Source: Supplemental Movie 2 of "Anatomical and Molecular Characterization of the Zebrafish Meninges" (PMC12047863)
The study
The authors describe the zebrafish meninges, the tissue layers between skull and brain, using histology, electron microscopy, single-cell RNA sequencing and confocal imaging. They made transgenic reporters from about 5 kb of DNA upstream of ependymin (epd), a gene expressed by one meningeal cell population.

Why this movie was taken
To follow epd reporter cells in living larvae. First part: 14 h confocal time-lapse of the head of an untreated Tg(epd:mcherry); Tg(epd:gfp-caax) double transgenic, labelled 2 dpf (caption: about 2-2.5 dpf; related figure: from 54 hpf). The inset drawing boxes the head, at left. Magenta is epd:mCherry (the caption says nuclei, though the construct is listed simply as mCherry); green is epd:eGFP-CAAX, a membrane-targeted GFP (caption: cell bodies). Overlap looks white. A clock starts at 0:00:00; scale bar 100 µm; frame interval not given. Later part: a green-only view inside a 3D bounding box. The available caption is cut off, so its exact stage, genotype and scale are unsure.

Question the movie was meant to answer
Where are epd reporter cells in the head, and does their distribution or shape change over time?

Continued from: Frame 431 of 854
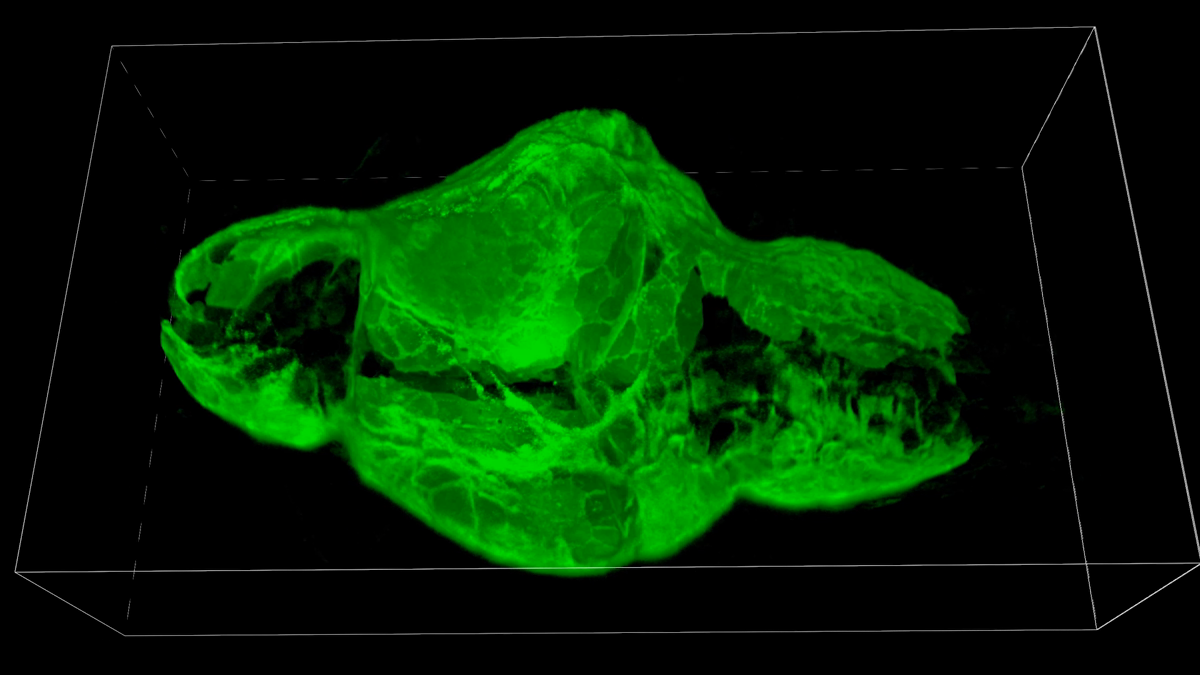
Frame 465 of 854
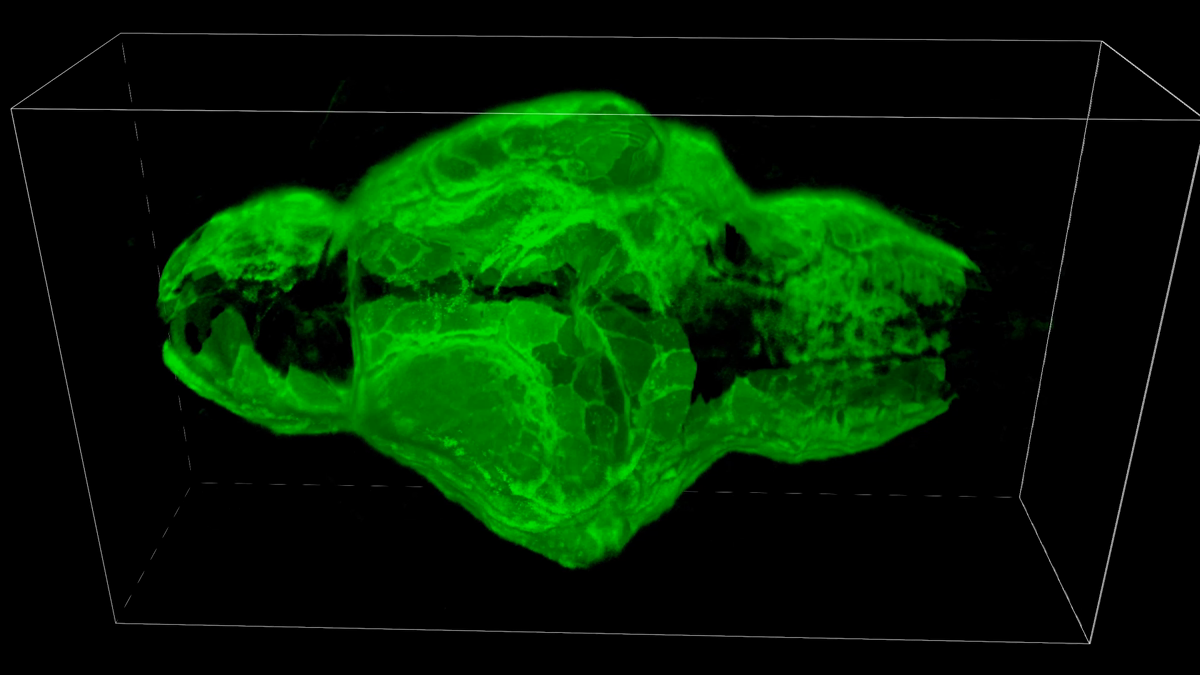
The epd-expressing meninges do not change here. As the fixed volume turns through a near-symmetrical view from its open side, the inner faces of the two tectal lobes appear as matching sheets of broad GFP-CAAX-outlined polygons. On each lobe a brighter, curved band arcs round a dimmer oval area. In other 5 dpf zebrafish, epd expression forms paired circles over the tectum, where epd-positive cells gather around loops of mural lymphatic endothelial cells (PMC11220022). These bands are probably such sheaths, although no lymphatic marker is present here.

One earlier reading needs correcting: the granular strands are not a single midline band but two roughly mirrored sets, one per side, and the set that crossed the midline gap did so by parallax. Both slide across the roof as the view turns, so they lie at a different depth from the curved bands. Pairing favours real tissue along the side walls, though both walls could share the same depth artefact.

The groove's diverging lines meet behind the tectal gap, and another thin band crosses in front of it, so left and right sheets are linked across the midline at both ends of the tectum. The intense patch has no match on the other lobe, which favours a local difference in that sheet.

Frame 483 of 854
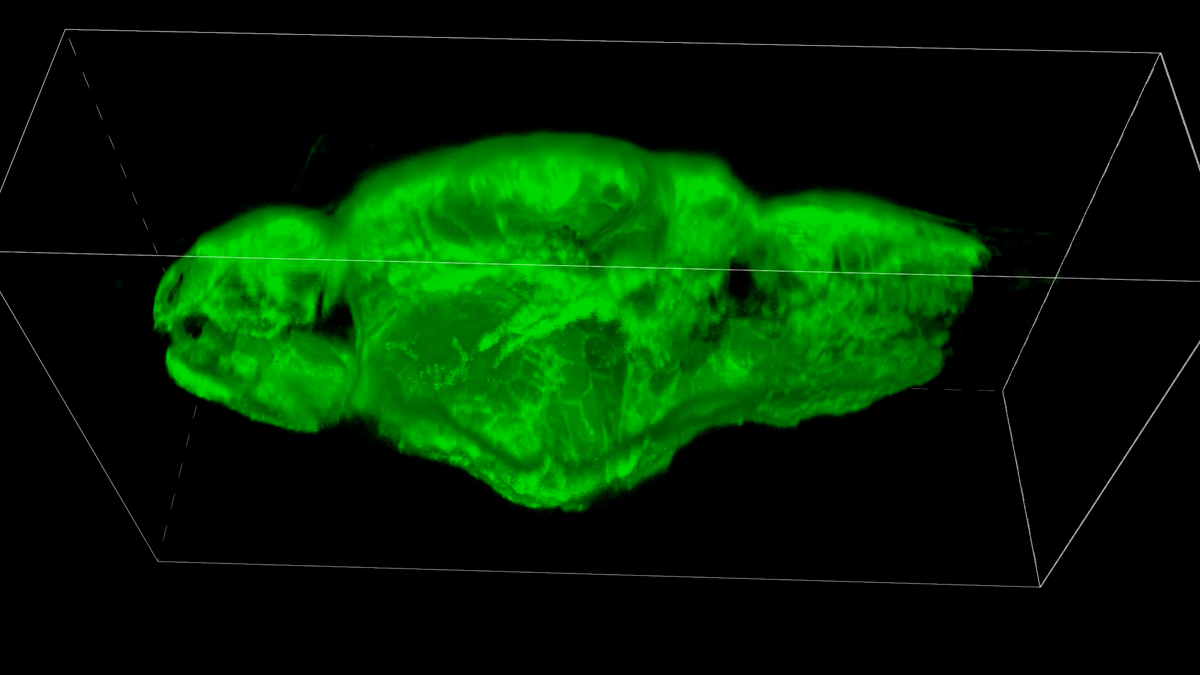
The epd-expressing meninges do not change here. Rotation of the fixed volume brings the outer flank of one side over the hollow, and the midline gaps over the tectum and hindbrain disappear behind nearer tissue or by foreshortening. No cells close them, which again places those gaps dorsally.

One dark opening behaves differently. The small hole at the front of the hindbrain, just behind the midbrain–hindbrain bulge, stays open and moves with the near side wall as the midline gap behind it vanishes. This modifies the earlier reading that favoured dorsal gaps throughout: this opening probably lies in the lateral or deep wall, where a cranial nerve, a vessel or the ear region could interrupt the sheet, although weak deep signal could also leave it dark.

The granular strands keep their forked shape while sliding across the opposite tectal lobe, and at their rear they merge with the near wall. They therefore seem attached to its deep edge, consistent with a fold or vessel-associated tissue, but GFP-CAAX alone cannot identify them.

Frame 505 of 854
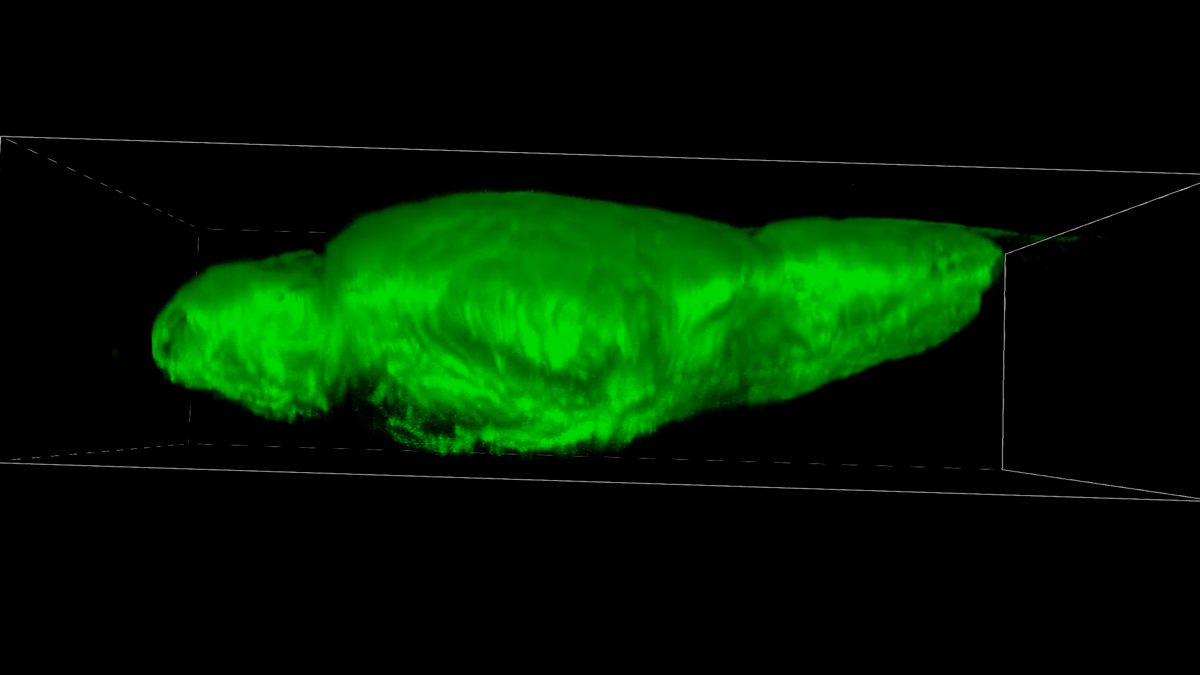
The epd-expressing meninges do not change here. Rotation of the fixed volume reaches the opposite flank, with the back of the head now uppermost, and shows that the sheet covers both sides of the brain. GFP-CAAX runs almost unbroken over forebrain, tectum and hindbrain, dipping between them, so the two flanks appear similarly enclosed and the main gaps remain dorsal and toward the deep side.

One earlier reading needs correcting: the small opening at the front of the hindbrain narrows and vanishes as this wall turns face-on, so it is probably not a hole in the flank but a sightline past its deep edge into the hollow.

Granular specks travel down to the deepest margin, at the lower front of the midbrain, where the sheet frays into points. That location strengthens the case for fading signal at depth, perhaps with shadowing by the pigmented eye, though sparse cells remain possible. The flank streaks again run along depth, so they say little about cell shape.

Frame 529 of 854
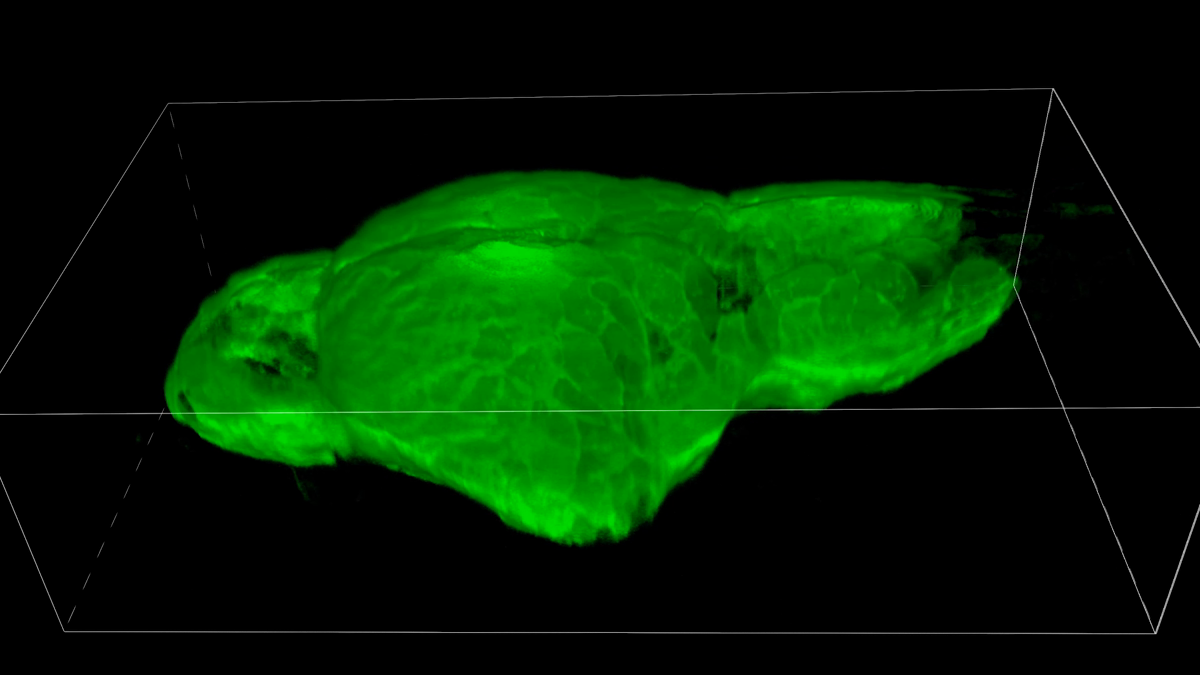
The epd-expressing meninges do not change here. The fixed volume rolls from flank toward dorsal, showing that side wall and roof are one sheet. As the tectal wall turns face-on, its depth streaks compress toward the lower margin and broad GFP-CAAX-outlined polygons emerge, further evidence that the cells are flat and that the streaks are optical. The granular specks pass out of sight behind the deep edge, as expected for material beneath or inside the shell.

The dorsal gaps reappear in their earlier places, over the forebrain, behind the tectum and along the rear hindbrain, where large rounded cell outlines border the opening. Between the tectal lobes there is only a narrow, dark crease. The midline gap noted earlier may therefore be partly a furrow into which both sheets dip, although this oblique view could hide its floor.

The intense patch sits on the crest of the near lobe, beside that crease. Overlapping cells or stronger reporter expression could explain it, but so could its shallow position during imaging.

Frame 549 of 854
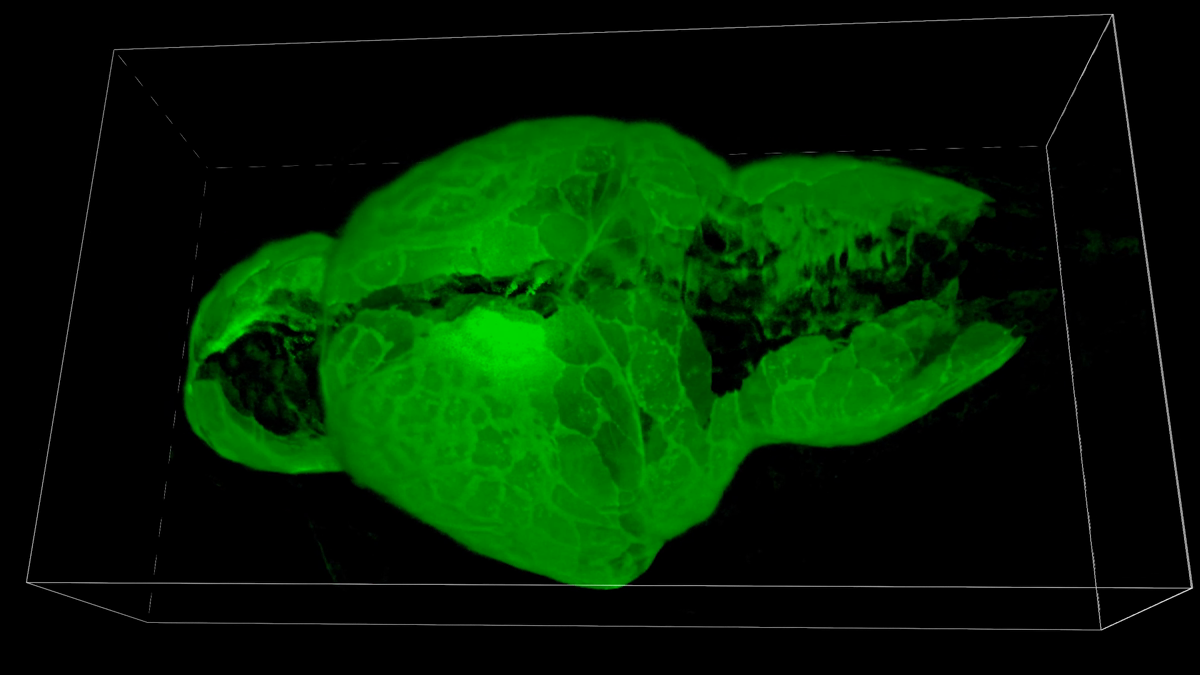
The epd-expressing meninges do not change here; the fixed volume rolls to a nearly dorsal view, which shows where the sheet ends. Along the tectal midline, the dark crease opens into a ragged cleft crossed by scraps of GFP-CAAX signal. I earlier suggested that this gap might be partly a furrow; this view instead favours a real break in labelled cover, though dim cells or pigment shadowing could still hide its floor.

Over the hindbrain, large, flat cells with complete outlines end at a scalloped rim. The lacy signal emerges from behind this rim as the view turns, so it lies deeper, probably on the inner face of the opposite wall or around the fourth ventricle, rather than being a roof of thin cells.

Behind the tectum, labelled cells bridge the midline near the converging groove lines. Some carry bright puncta, possibly GFP-CAAX in internal vesicles or small membrane folds.

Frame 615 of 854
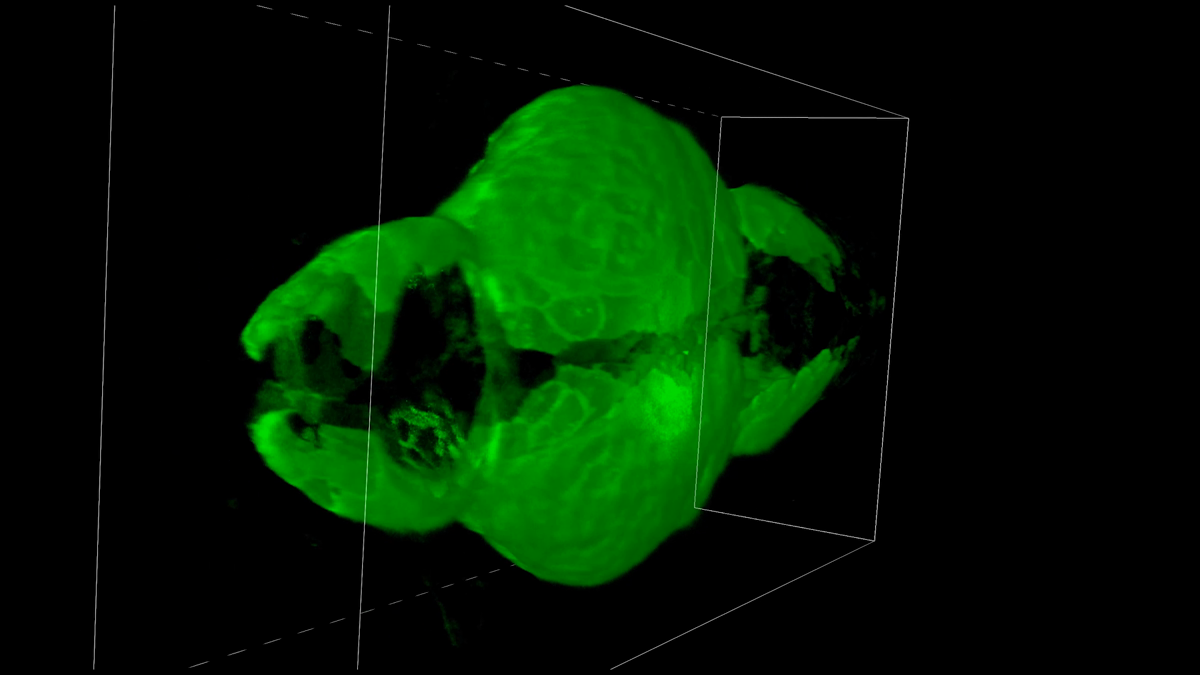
The epd-expressing meninges do not change here. The fixed volume levels to a dorsal view, then tips to look in from the front, showing how the layer ends around the forebrain. Broad GFP-CAAX-labelled sheets cover both flanks but end as separate horns at the anterior tip, with only dim, perforated signal between them. The forebrain gap therefore runs from roof to front, near where olfactory tissue meets the brain, although poorly labelled cells could bridge it.

Behind this gap, a thin band crosses the midline at the tectum's front edge and holds together as the angle changes, supporting the earlier link between left and right sheets.

Dim signal lines the rear of the tectal cleft, while its front stays open. I earlier favoured a complete break; the sheet may instead dip into part of it. A net-like patch inside the forebrain opening could be inward-folded or vessel-associated cells, or the granular depth signal seen earlier.

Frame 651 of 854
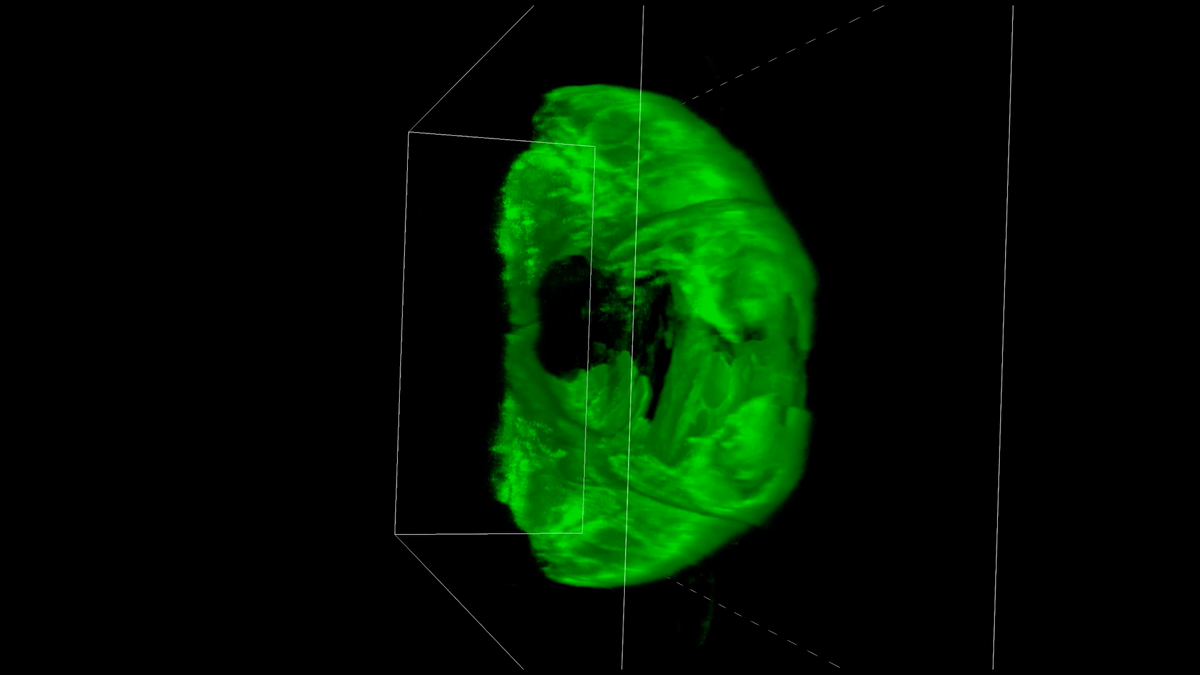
The epd-expressing meninges do not change here. The fixed volume turns through a snout-on view to look into the head from the front and below. GFP-CAAX shows the layer as nested bulges: a smaller forebrain envelope sits in front of the broader midbrain shell, separated on each side by a curved crease. The sheet therefore probably dips at this boundary too, as at the midbrain–hindbrain groove.

Both flanks now end along nearly the same deep plane, with bright specks at each margin. That alignment favours loss of imaging depth over a natural edge of the cell layer, so ventral cover remains unresolved.

Dim sheet with faint cell outlines appears between the bright forebrain horns, but along this line of sight it could be the inner face of the more distant tectal roof, so it does not show cells bridging the forebrain. The dark opening beyond it probably belongs to the hindbrain, seen through the hollow. The net-like patch slips behind the near wall, placing it inside the envelope. The intense tectal patch flattens into the surface as it turns edge-on, weakening the idea that it is thick tissue.

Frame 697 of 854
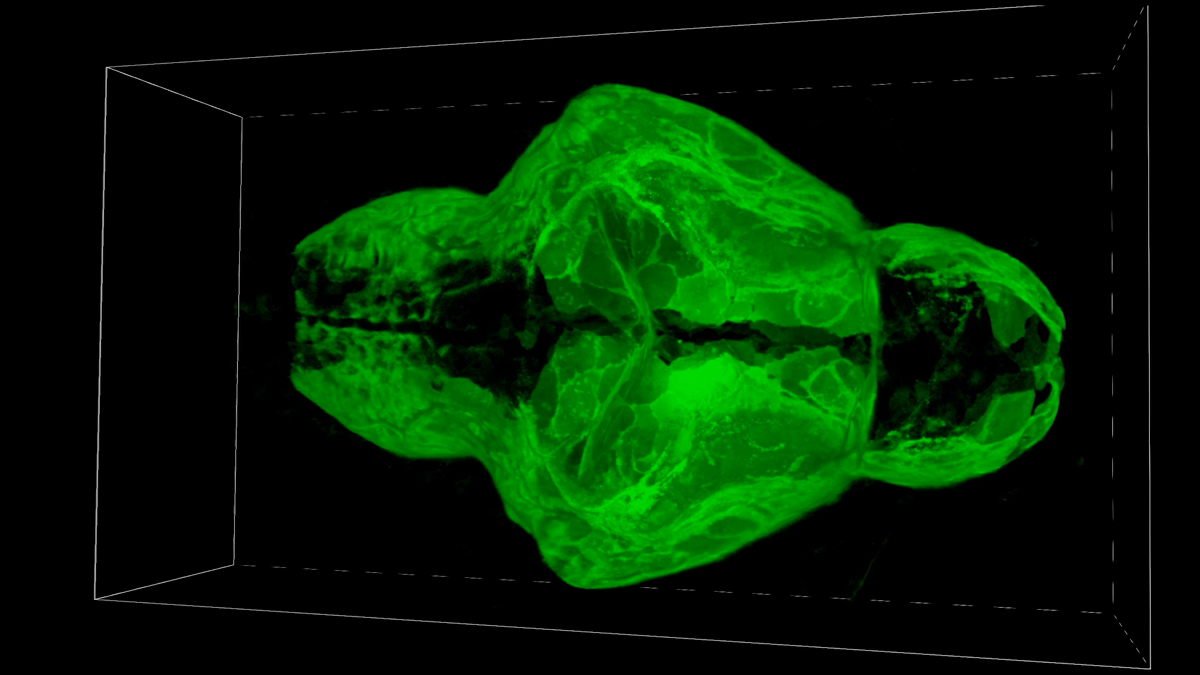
The epd-expressing meninges do not change here. The fixed volume turns from snout-on to a view probably from its open, deep side, looking onto the inner face of the dorsal sheet. Broad GFP-CAAX-outlined polygons again line both tectal lobes, with the paired granular strands lying across them.

As the view turns, the dim sheet seen between the forebrain horns slides back to join the tectal roof, and the dark opening beyond it opens into the hindbrain gap. Neither is part of the forebrain cover.

Inside the forebrain's front tip, flat cells line both walls and nearly meet, leaving a narrow notch. The forebrain gap therefore seems to lie mostly in the roof, where only faint mottling and specks remain.

The thin band at its rear spans from flank to flank, a continuous seam, fold or vessel-associated strip at the forebrain–midbrain boundary. The tectal cleft stays dark and ragged from inside too, favouring a break in labelled cover.

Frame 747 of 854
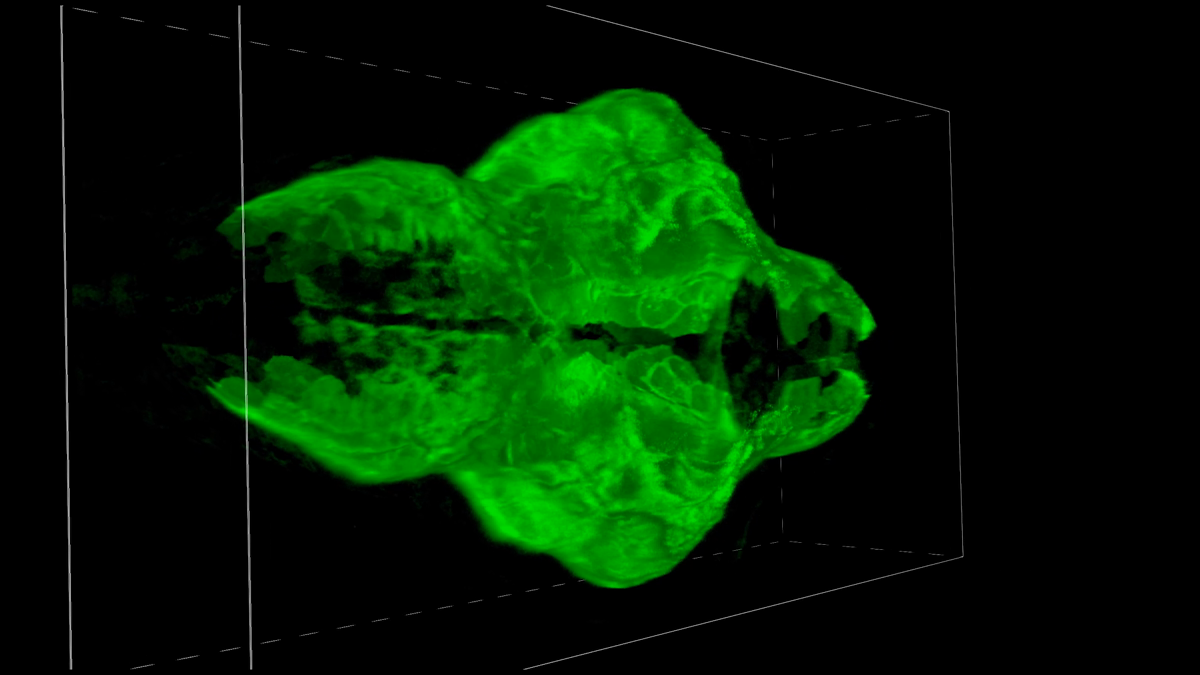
The epd-expressing meninges do not change here. The fixed volume turns until we probably look forward from behind and below, and parallax shows that the hindbrain signal sits at two levels. The large, flat GFP-CAAX cells along its flanks end toward the rear in scalloped edges, while the lacy signal slides forward relative to them. This supports the earlier reading that the lacy signal lies deeper than the dorsal rim. It also covers the dark area just behind the tectum, where no cells have moved in. The granular strands shift forward too, as expected of deep material.

A dim, perforated sheet now spans the forebrain's front tip and keeps its place between the horns as the angle changes. Labelled cells therefore probably do bridge the front, and the notch seen from below is only a shallow break, although the roof behind stays open. The roughly paired dark holes beside the midline could be where olfactory nerves pass through, but weakly labelled cells would look similar.

